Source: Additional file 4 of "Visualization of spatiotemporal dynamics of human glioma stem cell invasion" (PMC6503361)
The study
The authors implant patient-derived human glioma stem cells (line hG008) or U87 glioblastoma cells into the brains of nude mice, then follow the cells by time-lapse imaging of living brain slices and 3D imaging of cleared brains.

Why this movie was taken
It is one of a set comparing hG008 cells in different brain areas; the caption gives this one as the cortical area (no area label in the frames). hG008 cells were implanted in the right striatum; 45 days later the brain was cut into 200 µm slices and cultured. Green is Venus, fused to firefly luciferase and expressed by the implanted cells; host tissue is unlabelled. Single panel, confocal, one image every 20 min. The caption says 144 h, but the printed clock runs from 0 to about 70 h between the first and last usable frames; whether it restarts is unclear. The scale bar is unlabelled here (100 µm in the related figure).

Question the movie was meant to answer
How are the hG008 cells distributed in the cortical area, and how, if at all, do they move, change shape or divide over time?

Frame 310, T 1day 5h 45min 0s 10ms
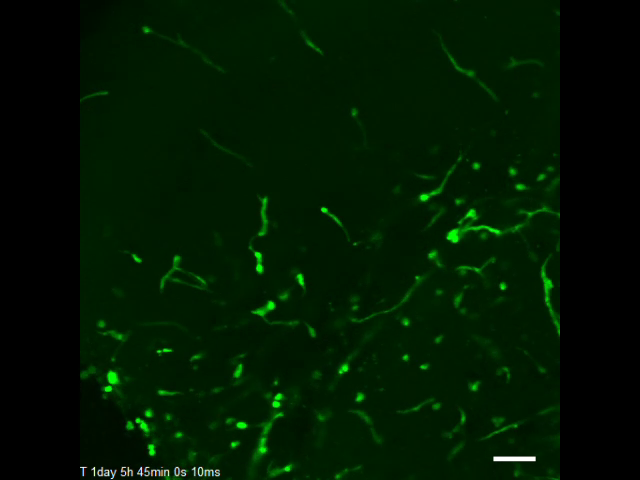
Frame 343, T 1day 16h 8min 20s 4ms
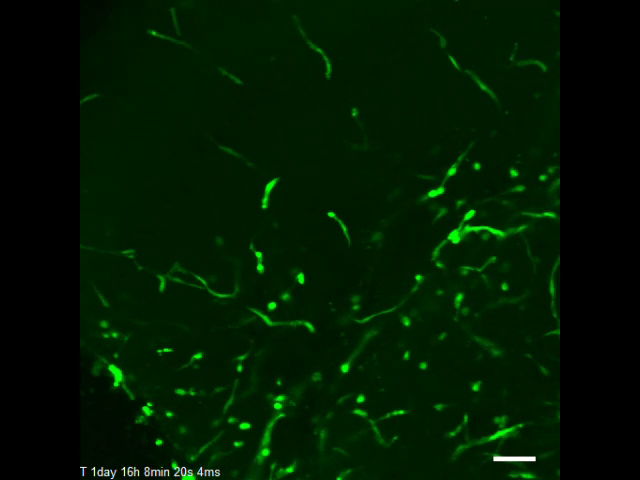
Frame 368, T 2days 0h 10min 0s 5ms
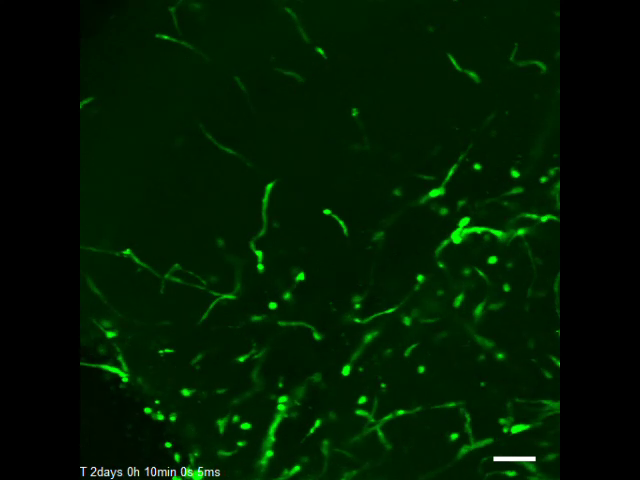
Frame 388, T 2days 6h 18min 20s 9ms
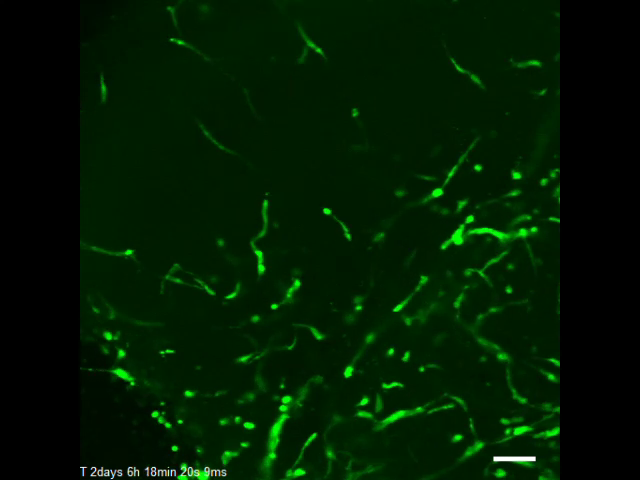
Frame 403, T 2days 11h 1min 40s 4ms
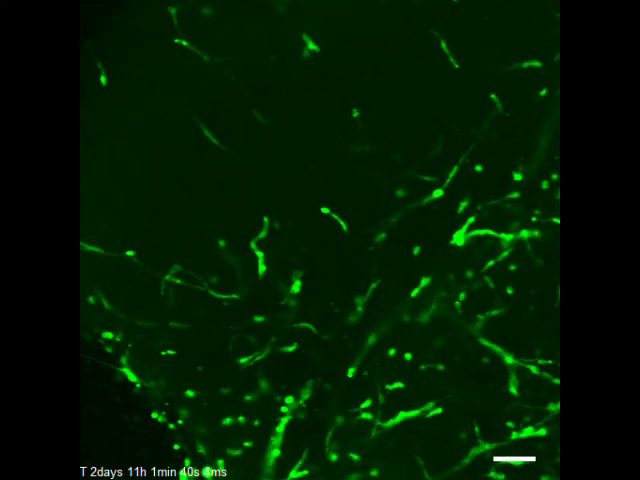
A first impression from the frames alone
A spindle leaves an anchored partner, steps away, then returns along the same line. Seen: the front of the central cell leaves a bilobed base by about 23 h, moves outward by about 60 µm, then reaches back from about 42 h. By 59 h it is drawn into one compact body with the base, which stays almost fixed. A faint thread thins to the limit of visibility before the return. Known: glioma cells can keep long membrane tubes to other tumour cells. Inference: a persistent tether or a reused track could make migration reversible, so a departed cell may be pulled home rather than choosing a new path.

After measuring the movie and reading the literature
A departing glioma cell retraces its own path
In a living brain slice, one spindle-shaped human tumour cell moves about 80 µm from a fixed partner, pauses, then grows an arm back along nearly the same line and rejoins it; whether a reused track or a very faint connecting thread guides the return cannot be decided from this movie.

What would settle the cause could not be tested: there is no nuclear label, no host label, no cut of the thread and no usable rate of return in other cells. What follows is one event.

The movement is real. In sparse cortex a compact column of tumour cells sends out a thin, bent process; a body slides along it, leaving a two-lobed base. The leaver's centre shifts about 80 µm and its rear about 105 µm, taking the bar as 100 µm. It pauses near 42 h on the second clock. A new process grows from its former rear, reaches the base within hours, and only afterwards does the former front shorten, until all is one compact body at about 62 h. The base stays put and drift is far smaller than the excursion. The inner part of the route is reused to about 1 to 2 pixels; the outer tip first tried another branch, so the match is not complete.

Is the cell pulled home by a thread? A faint strand can be measured across the gap at its widest, 1 to 4 grey levels over background. It is not seen to break. But compression leaves up to about 2 levels elsewhere, the strand blends with a blurred neighbour, and it may be partly the base's own stub. Its exact position favours neither idea. The sequence, new arm first and retraction later, looks like ordinary reversal of polarity rather than dragging.

Comparison cells do not decide it. At upper right an arm shortens and re-extends along a line with almost no signal in the vacated stretch, so reuse of a line can occur without an obvious thread. Yet the bodies that part there do not return, nor does a departing cell in the callosum movie. Thus 1 of 3 separations followed ended in return, and it was the one with a faint strand. That leans towards the tether idea, but three cases, one with an unmeasured gap, carry little weight. Striatum and ventricle-zone movies were too crowded.

The best reading, at about 55%, is a cell shuttling on a fixed line; a tether is at about 22%, and a single stretched cell about 15%. The source paper reports to-and-fro motion in the corpus callosum and reversal of daughters after division, but Figs 2 and 3 and Additional file 1 do not show this event. The nearest opened study reports glioma cells running along tumour microtubes in culture and sometimes reversing. What remains new is one full trip out and back to an anchored partner in a cortical slice.

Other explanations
1. Persistent tether guides or pulls the cell home (about 22%). For: ridge across the gap until the return; 1 of 1 threaded separation returned, 0 of 2 without an obvious thread (callosum gap not measured). Against: base not displaced; return starts with protrusion; thread is at the codec limit and may be the base's own stub. Thread position does not decide: it lies about 3 px off the outward line in rows y 230-236, but return lies nearer outward at y 230-233 and nearer the thread at y 236, and drift of 1-2 px is of similar size.
2. One multi-lobed cell or syncytium stretching and shortening (about 15%). For: no clear break, signal roughly conserved. Against: stable separate signal in base and leaver. No nuclear label.
3. Division with daughters rebounding, for the departure only (about 6%). The paper describes this. Against: slow process first, no rounding in the frames viewed. It would not explain the return.
4. Drift, focus or coding artefact (about 2% for the movement; much higher for the thread).

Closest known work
Nearest opened: PMC12916726 (passages). GBM cells move along tumour microtubes in culture, mostly one way, with cells reversing direction also observed. Same: reversal on a linear cell-made track. Left as new: one cell leaving and rejoining a fixed partner in a cortical slice.
PMC6503361 (source, opened): to-and-fro motion in corpus callosum; no return to a partner in cortex.
PMC6301947 (passages): pause-and-burst movement in human GBM slices; no retracing in the passages read.
PMC13728213 (passages): PDX slice tracking with turning angles; no thread-guided return in the passages read.
PMC6818150 and PMC10684558: search openings only, not opened.

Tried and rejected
A path overlap of 0 px was dropped because both averages shared frames. A first thread test with a wide window was pulled to a blurred spot and to the leaver's body; redone narrower. Thread position as evidence for a track over a tether was dropped: rows disagree and drift is of similar size. Use of the upper-right group as proof that untethered cells return was withdrawn: it is an arm re-extending, and the bodies that part there do not return. V-shaped kymographs at upper middle and upper left proved to be branching paths, several cells or turning cells. A callosum group near (260,300) is branched and crowded. No reversal rate was obtained; too few isolated cells.

